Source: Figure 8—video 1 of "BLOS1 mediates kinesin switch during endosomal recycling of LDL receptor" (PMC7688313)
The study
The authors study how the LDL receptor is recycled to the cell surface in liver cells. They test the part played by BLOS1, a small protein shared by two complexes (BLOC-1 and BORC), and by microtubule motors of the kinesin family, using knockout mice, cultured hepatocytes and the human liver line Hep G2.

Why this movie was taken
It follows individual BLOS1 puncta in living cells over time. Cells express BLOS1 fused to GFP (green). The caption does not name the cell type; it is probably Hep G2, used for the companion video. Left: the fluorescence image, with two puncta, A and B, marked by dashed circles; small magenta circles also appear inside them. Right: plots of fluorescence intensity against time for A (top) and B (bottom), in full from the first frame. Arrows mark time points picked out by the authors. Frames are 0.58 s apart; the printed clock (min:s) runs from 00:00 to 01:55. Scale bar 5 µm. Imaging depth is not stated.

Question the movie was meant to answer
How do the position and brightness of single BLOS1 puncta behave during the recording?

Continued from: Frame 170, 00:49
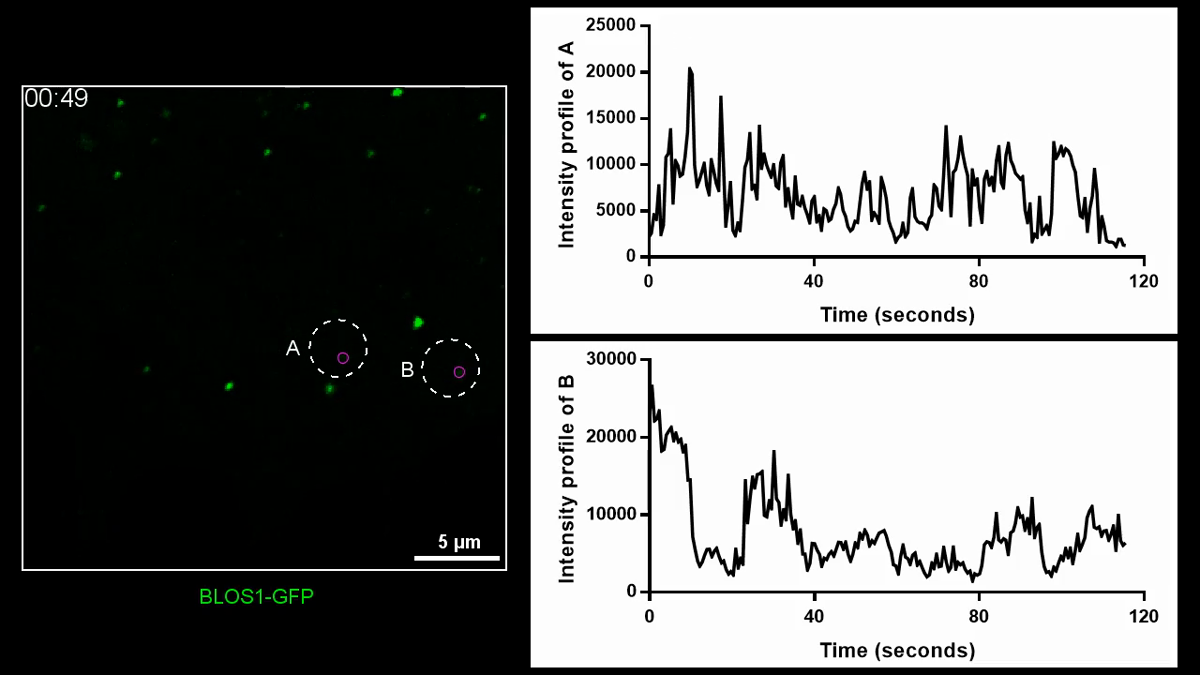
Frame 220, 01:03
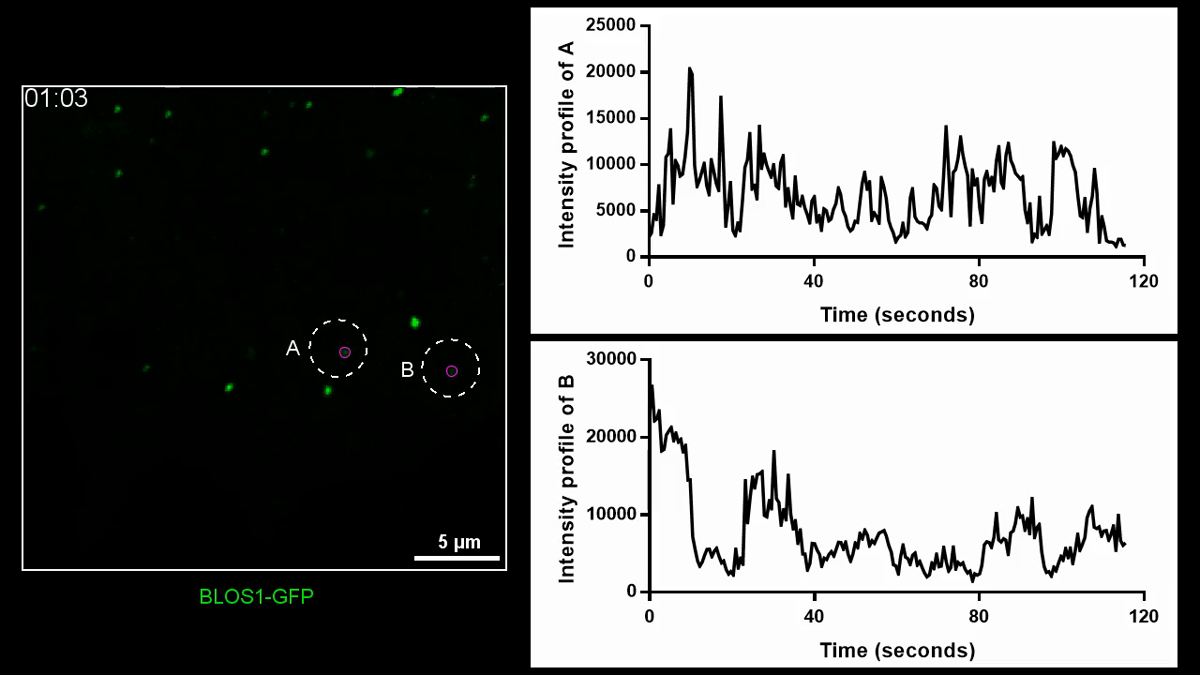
A and B still hold only modest BLOS1, but A's low state now breaks into short bouts. A's trace peaks near 9,000 at about 52 s and 8,500 at 56 s, falls to about 1,500 near 60 s, then climbs again as a faint punctum returns. B rises only to about 8,000 between 52 and 57 s, then sinks to roughly 3,000–4,000. The tracked positions move only about 0.4 µm overall, so A's reappearances suit a confined carrier rather than directed travel.

The two traces roughly rise and fall together, which hints at a shared small shift in depth. Yet the punctum just outside A, about 2 µm away, brightens by 51 s and stays bright through A's trough, so any shift must affect structures unequally. Independent binding and release of BLOS1 also remains possible.

Elsewhere, one faint punctum sharpens by 51 s and persists almost in place, so long-lived, weakly mobile BLOS1 assemblies coexist with flickering ones.

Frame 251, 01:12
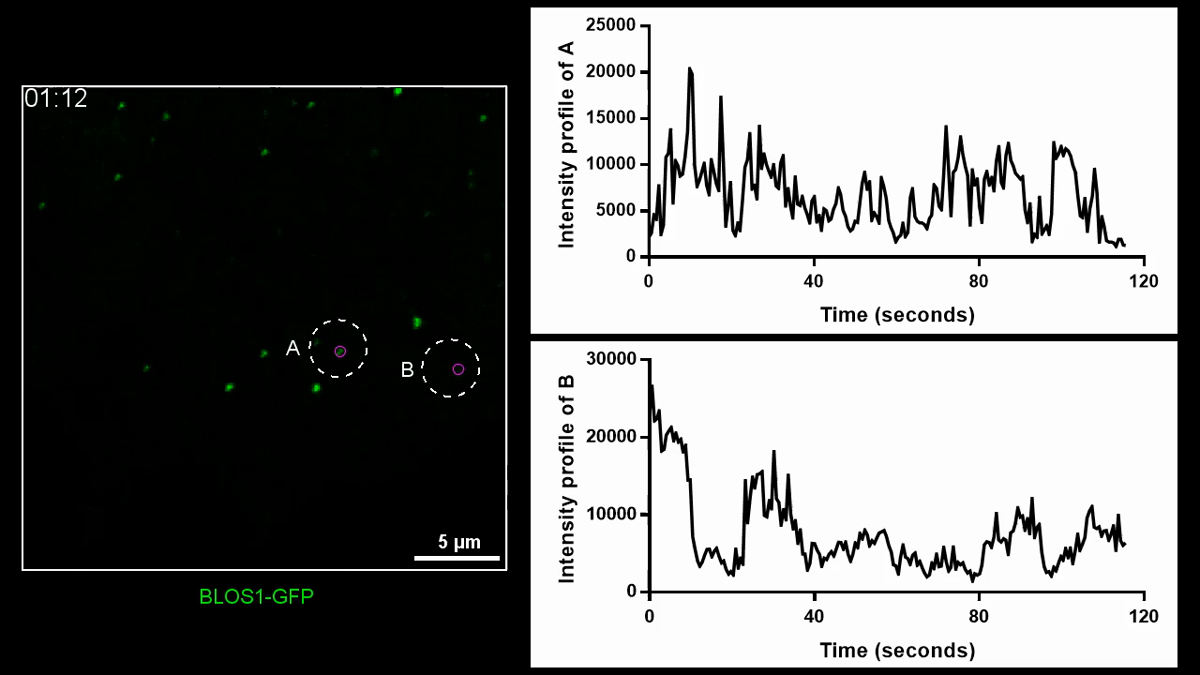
BLOS1 becomes readily detectable again at site A, while B stays nearly empty. A's trace dips to about 3,000 near 67 s, then rises unevenly to about 14,000 at 72 s, its highest since about 27 s, with a small punctum visible in the tracking circle. That position shifts only about 0.3 µm, and no neighbour merges with it, so sideways arrival does not explain the gain.

The punctum just outside A and the bright one beside B also dim around 66–68 s, then recover, while distant puncta change little. That supports a small local depth shift contributing to A's dip and return. B remains at about 2,000–5,500, so focus cannot account for everything unless B's structure lies deeper or has lost BLOS1.

The punctum outside A, fixed until nearly 71 s, then steps about 0.8 µm away from B within 1.2 s. That is about 0.7 µm/s, within the range of a motor-driven carrier, although a brief tug on its host organelle would look alike. Another punctum, over 4 µm from A, sharpens without a traceable approach.

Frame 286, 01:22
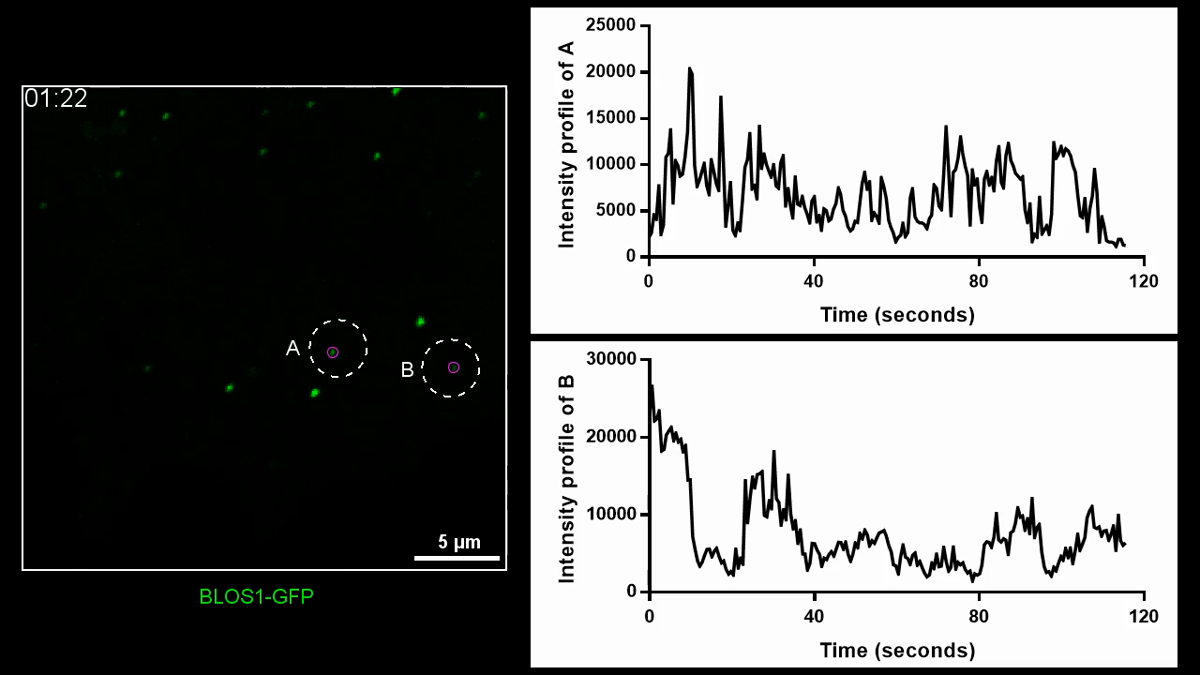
BLOS1 at A flickers between low and intermediate levels without building up, while B begins another gain. A's trace reaches about 13,000 near 76 s, falls to 3,000–4,000 near 78 and 80–81 s, and recovers each time within a second or two. Its punctum vanishes at 77–78 s but soon returns, shifting about 0.5 µm overall, so a confined carrier moving in depth remains likelier than BLOS1 repeatedly detaching and rebinding. B climbs from about 1,500 to 6,500, most of it in one step at about 81 s. In that same frame the bright punctum beside B doubles and A recovers, while puncta in other parts of the cell dim by about a third. As at 23 s, this is the mark of a shared depth shift rather than BLOS1 assembling at B.

The best sign of transport is the faint punctum on A's far side from B. It sits still until 79 s, then travels about 1.3 µm toward the cell margin by 81 s, at roughly 0.6 µm/s, and pauses. That is compatible with slow motor-driven movement. It nearly fades out at the end, about 2 µm short of a bright punctum.

The bright punctum just outside A has stopped after its step and holds its new place, so its motion was a brief run rather than a drift.

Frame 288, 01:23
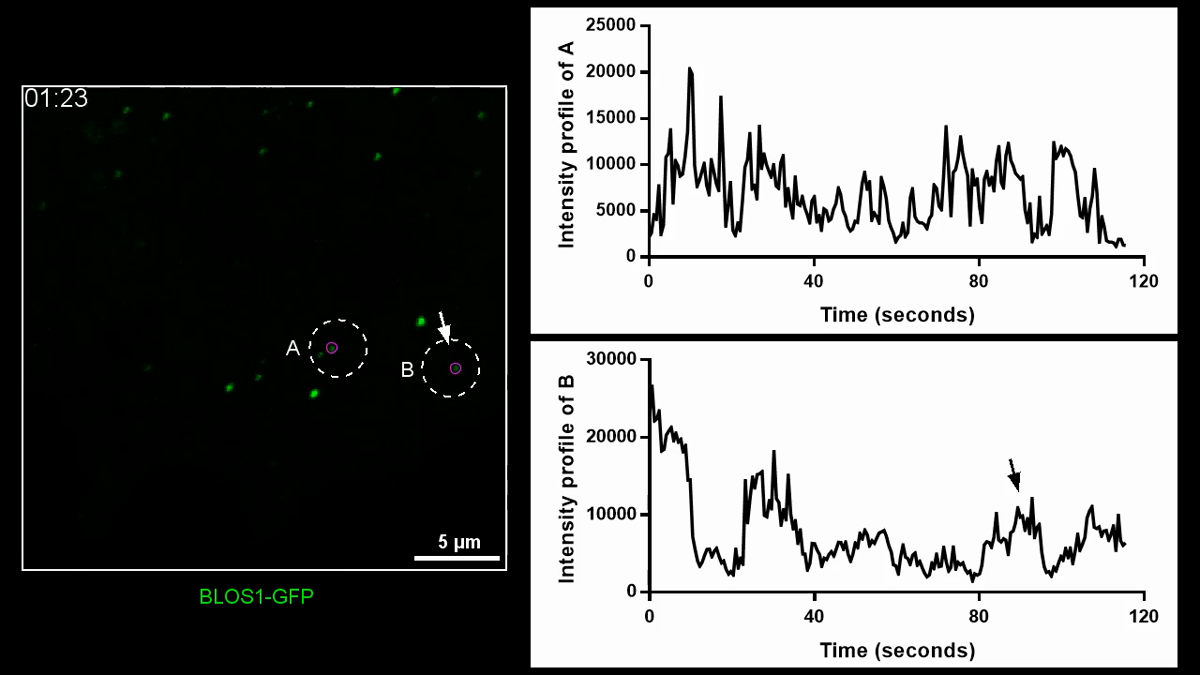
BLOS1 at B is now visible in its second recovery, the bout the authors' arrow marks. The return itself came about two seconds ago, in a step from about 3,000 to 6,000 that coincided with the brightening of the bright punctum beside B; the trace now holds near 6,000–7,000, with a faint punctum in the tracking circle. The level is lower than the 14,000 reached at about 23 s, but the onset is almost as abrupt, so slow binding of complexes to a stationary membrane is not what it suggests. The position shifts only about 0.1 µm and no neighbour travels in, so BLOS1 again returns without visible sideways transport, probably as its structure comes back into focus.

A's punctum dims modestly and its tracked position moves about 0.3 µm, within its usual wandering. The faint punctum on A's far side, barely detectable for one frame, brightens again about 0.5 µm farther on and about 2 µm from the bright one. The brief gap and short distance make it probably the same carrier.

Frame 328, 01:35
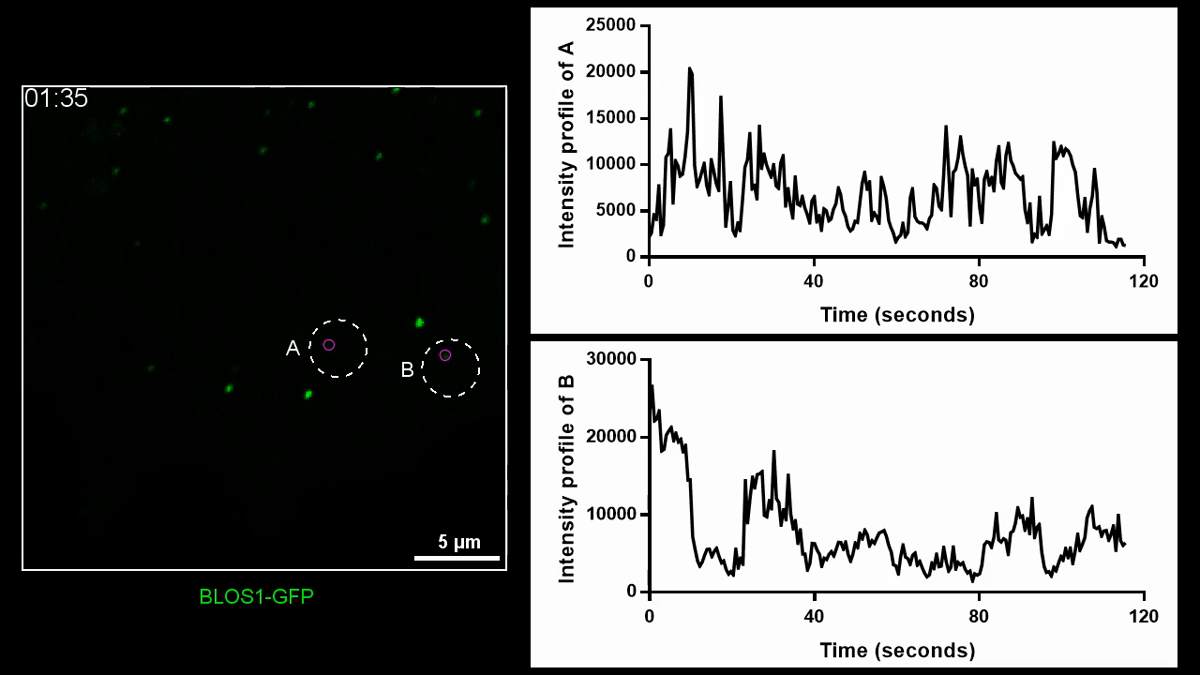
B's BLOS1 punctum now moves sideways while clearly visible, so B is not permanently fixed. Its second bout rises unevenly, dips near 87 s, reaches 11,000–12,000 between 89 and 93 s, then falls. From 91 to 93 s the punctum shifts about 0.8 µm toward the bright punctum beside B, ending about 1 µm from its 83 s position. About 0.4 µm/s could be a short motor-driven step. It leads away from the nearby cell margin, so if microtubule plus ends face the margin, as is usual, dynein would fit better than a kinesin; motion of the host organelle would also fit. A does the reverse: BLOS1 there peaks near 12,000 at 87 s and falls to about 2,000 by 93 s, so a shared focus change cannot explain both.

The clearest transport so far lies elsewhere. A bright punctum enters from beyond the imaged area at about 88 s and covers more than 2 µm in little over a second, about 2 µm/s, before stopping. From 92 to 95 s it backs up about 1 µm and stops again. Fast run, pause and reversal are typical of a carrier on microtubules.

The faint punctum on A's far side makes one more short step, about 0.7 µm in 1.2 s, pauses for some 3 s and then fades.

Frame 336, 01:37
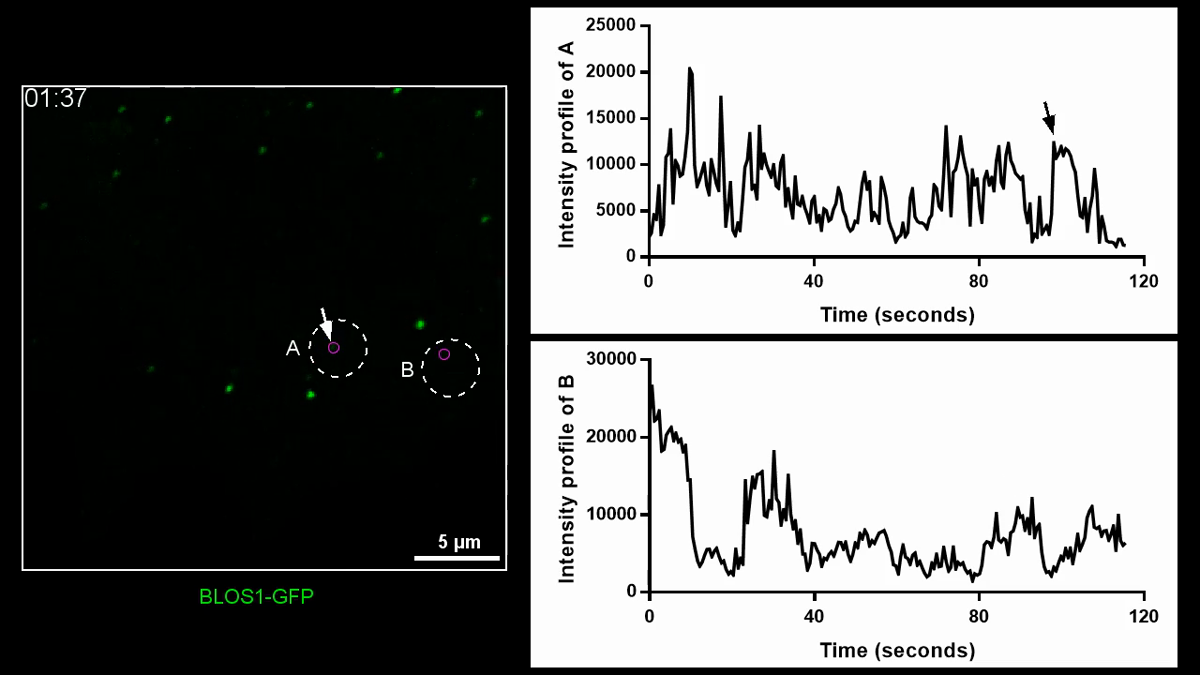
BLOS1 at A is on the threshold of another gain, while the bout at B is ending. The authors' arrow at A marks the start of the rise: the trace shows a brief blip near 6,500 at about 95 s, a return to 2,500–3,500, and only then the first upturn. The image catches the onset, with hardly any punctum in the tracking circle yet. The tracked position shifts about 0.4 µm while almost empty, so that is not evidence of transport, and no bright neighbour travels in.

B falls from about 7,000 to 2,500, while its position moves only about 0.1 µm, so the sideways step seen just before does not become a sustained run. The bright puncta near A and B hold steady, arguing against a general loss of fluorescence. They also show no joint brightening like the ones that accompanied B's returns at 23 and 81 s, so whatever starts at A now is local: its own carrier entering focus, or BLOS1 recruited to a membrane already there.

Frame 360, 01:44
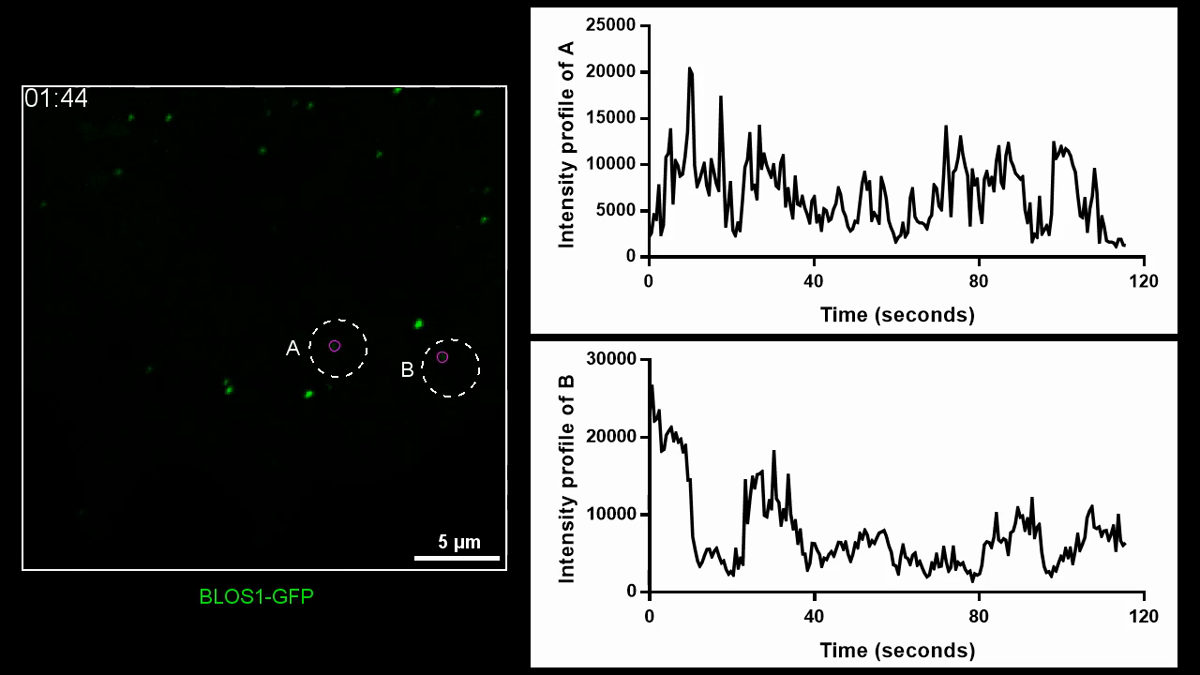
BLOS1 appears at A almost at once, holds for about four seconds, then fades. A's trace jumps from about 2,500–3,500 to 12,500 by 98 s, stays near 11,000–12,000 until 102 s, and drops to roughly 5,000 by 105 s, by which time the tracking circle looks nearly empty and the arrow is gone. Other puncta hardly change at the jump, so this gain belongs to A's own structure. Stationary puncta elsewhere have by now lost around 60% of their early signal to bleaching, so the plateau represents at least as much BLOS1 as A's tallest early peak. It is also steadier than A's usual flicker: the structure was probably held in focus briefly, perhaps tethered, although rapid recruitment followed by slower release of BLOS1 would fit too. The tracked position shifts about half a micrometre at onset, then wanders back, with no sustained run.

B slowly rises from about 2,500 toward 6,500 while A fades, shifting only about 0.2 µm, so the sites again change independently.

On A's far side from B, a faint punctum settles beside the bright one, about 0.8 µm away and briefly 0.5 µm. That suits a short approach or a loose tether, and the two have not merged.

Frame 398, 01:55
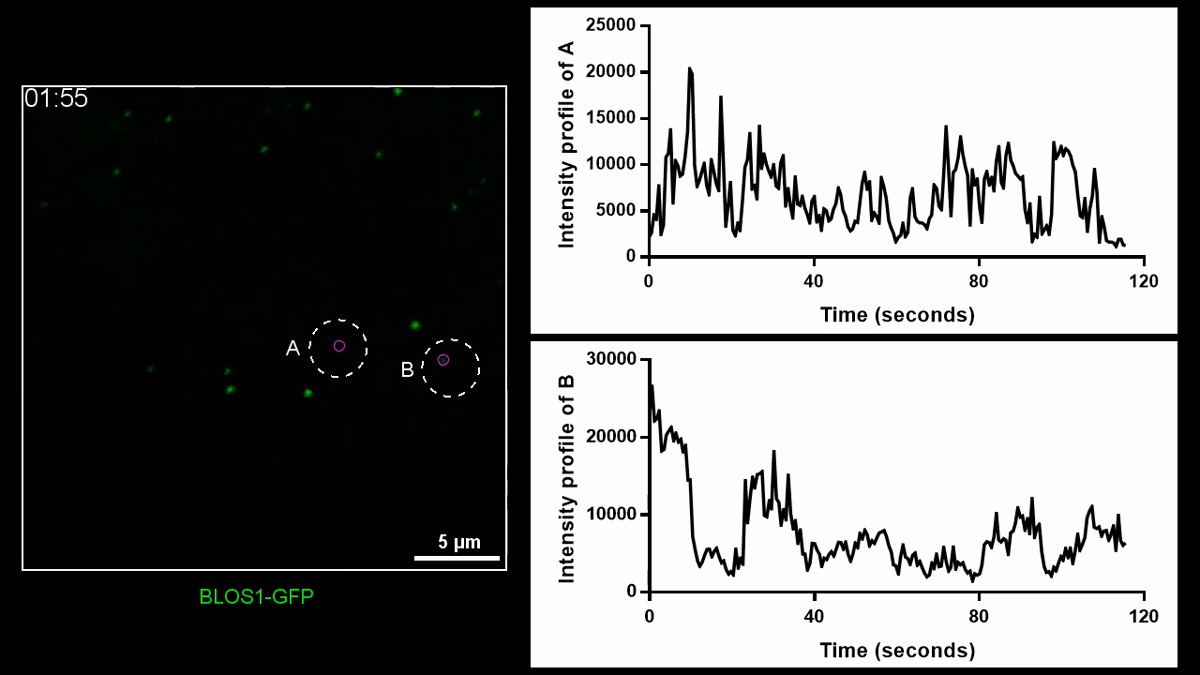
BLOS1 nearly disappears from A, whereas B enters a third bout, so the two sites end in opposite states. A's trace makes one last brief rise to about 9,500 near 108 s, with a small punctum, then settles near 1,000–2,000. B reaches about 11,000 at 107–108 s and ends near 6,000. Both stay within roughly half a micrometre. B's successive maxima fall (about 27,000, 18,000, 12,000, 11,000), but the stationary punctum nearest A fades smoothly to about 70%, 40% and 39% at the same times. Allowing for this bleaching, B returns to nearly the same amount of BLOS1 each time, which suits one structure coming and going from view better than assembly from scratch.

Transport shows elsewhere: the punctum that ran into view at about 88 s makes another run, about 1.3 µm between 108 and 110 s at roughly 0.5–0.6 µm/s, in the direction of its first, dims, and halts. Having been followed in every frame, it is one carrier making repeated runs and pauses, as motors on a microtubule would produce. The faint punctum on A's far side stays within about 1 µm of its bright neighbour without fusing.

Overall, A and B are mostly confined and intermittently visible, while a few BLOS1 carriers travel; depth movement and protein exchange are not fully separated.

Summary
In other work, BLOS1 acts on endosomes and lysosomes in two ways: through BLOC-1 in forming recycling tubules, and through BORC in coupling organelles to kinesins. Here BLOS1-GFP forms scattered puncta, probably complexes on such membranes, which no marker identifies; A and B lie in peripheral cytoplasm. Site B starts bright (about 27,000), declines, and drops to 7,000 near 10 s. It recovers abruptly at 23 s, fades by 37 s, and has weaker bouts at about 81–95 s and from about 105 s. Site A starts nearly empty, peaks near 20,000 at 10 s, collapses by 18 s, then flickers, with a steadier plateau at 98–102 s before almost vanishing. Both stay within about 1.7 µm of where they were first bright, though B steps about 0.8 µm at 91–93 s. Stationary neighbours fade to roughly 30–45% through bleaching. B's two abrupt returns coincide with brightness changes across the field, so a shared depth shift probably explains much of them; A's last gain does not. A few other puncta make clear runs.

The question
The movie answers partly. It shows clearly that brightness at A and B changes repeatedly within seconds while position stays mostly confined: B is bright at 00:00, almost empty at 00:18, visible again at 00:23 and 01:23, and dim at 00:49; A peaks at 00:10 and is nearly empty at 00:18 and 01:55. The sites vary together from about 00:23 to 01:03, but not before or near the end. Neither site makes a sustained run, whereas a few other puncta travel 1–2 µm in one to three seconds. The movie does not fully show why brightness changes. Depth movement is the better-supported cause of B's returns at 00:23 and 01:21, but carriers moving in depth singly, BLOS1 binding and release, or different puncta entering the tracked spot all remain possible, and positions tracked during dim periods are unreliable. It shows nothing directly about LDL receptor, microtubules or kinesin.

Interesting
1. B's returns at 00:23 and 01:21 are not private events. In the same frames the pair beside B jumps, A returns, and puncta elsewhere dim, with many of the same puncta brightening or dimming both times. A shift in depth is likely (high confidence). A's rise at 98 s has no such company and is the better candidate for a local event. Fast volumetric imaging with a membrane marker would separate the two.

2. Allowing for bleaching, B's four maxima are nearly equal (about 26,000–30,000 each). One structure with stable BLOS1, moving in and out of view, explains this simply (moderate confidence). Photobleaching B while it is visible would test it: new BLOS1 on return would mean exchange.

3. Some BLOS1 carriers run and pause. One enters view at about 88 s at roughly 2 µm/s, stops, backs up about 1 µm by 95 s, and runs another 1.3 µm at 108–110 s; a structure about 1.2 µm long moves 1.5 µm at 29–32 s before blurring at 40 s. Microtubule motors are the likely cause (moderate confidence), though motor type is unknown. Labelled microtubules, with and without nocodazole or kinesin knockdown, would test it.

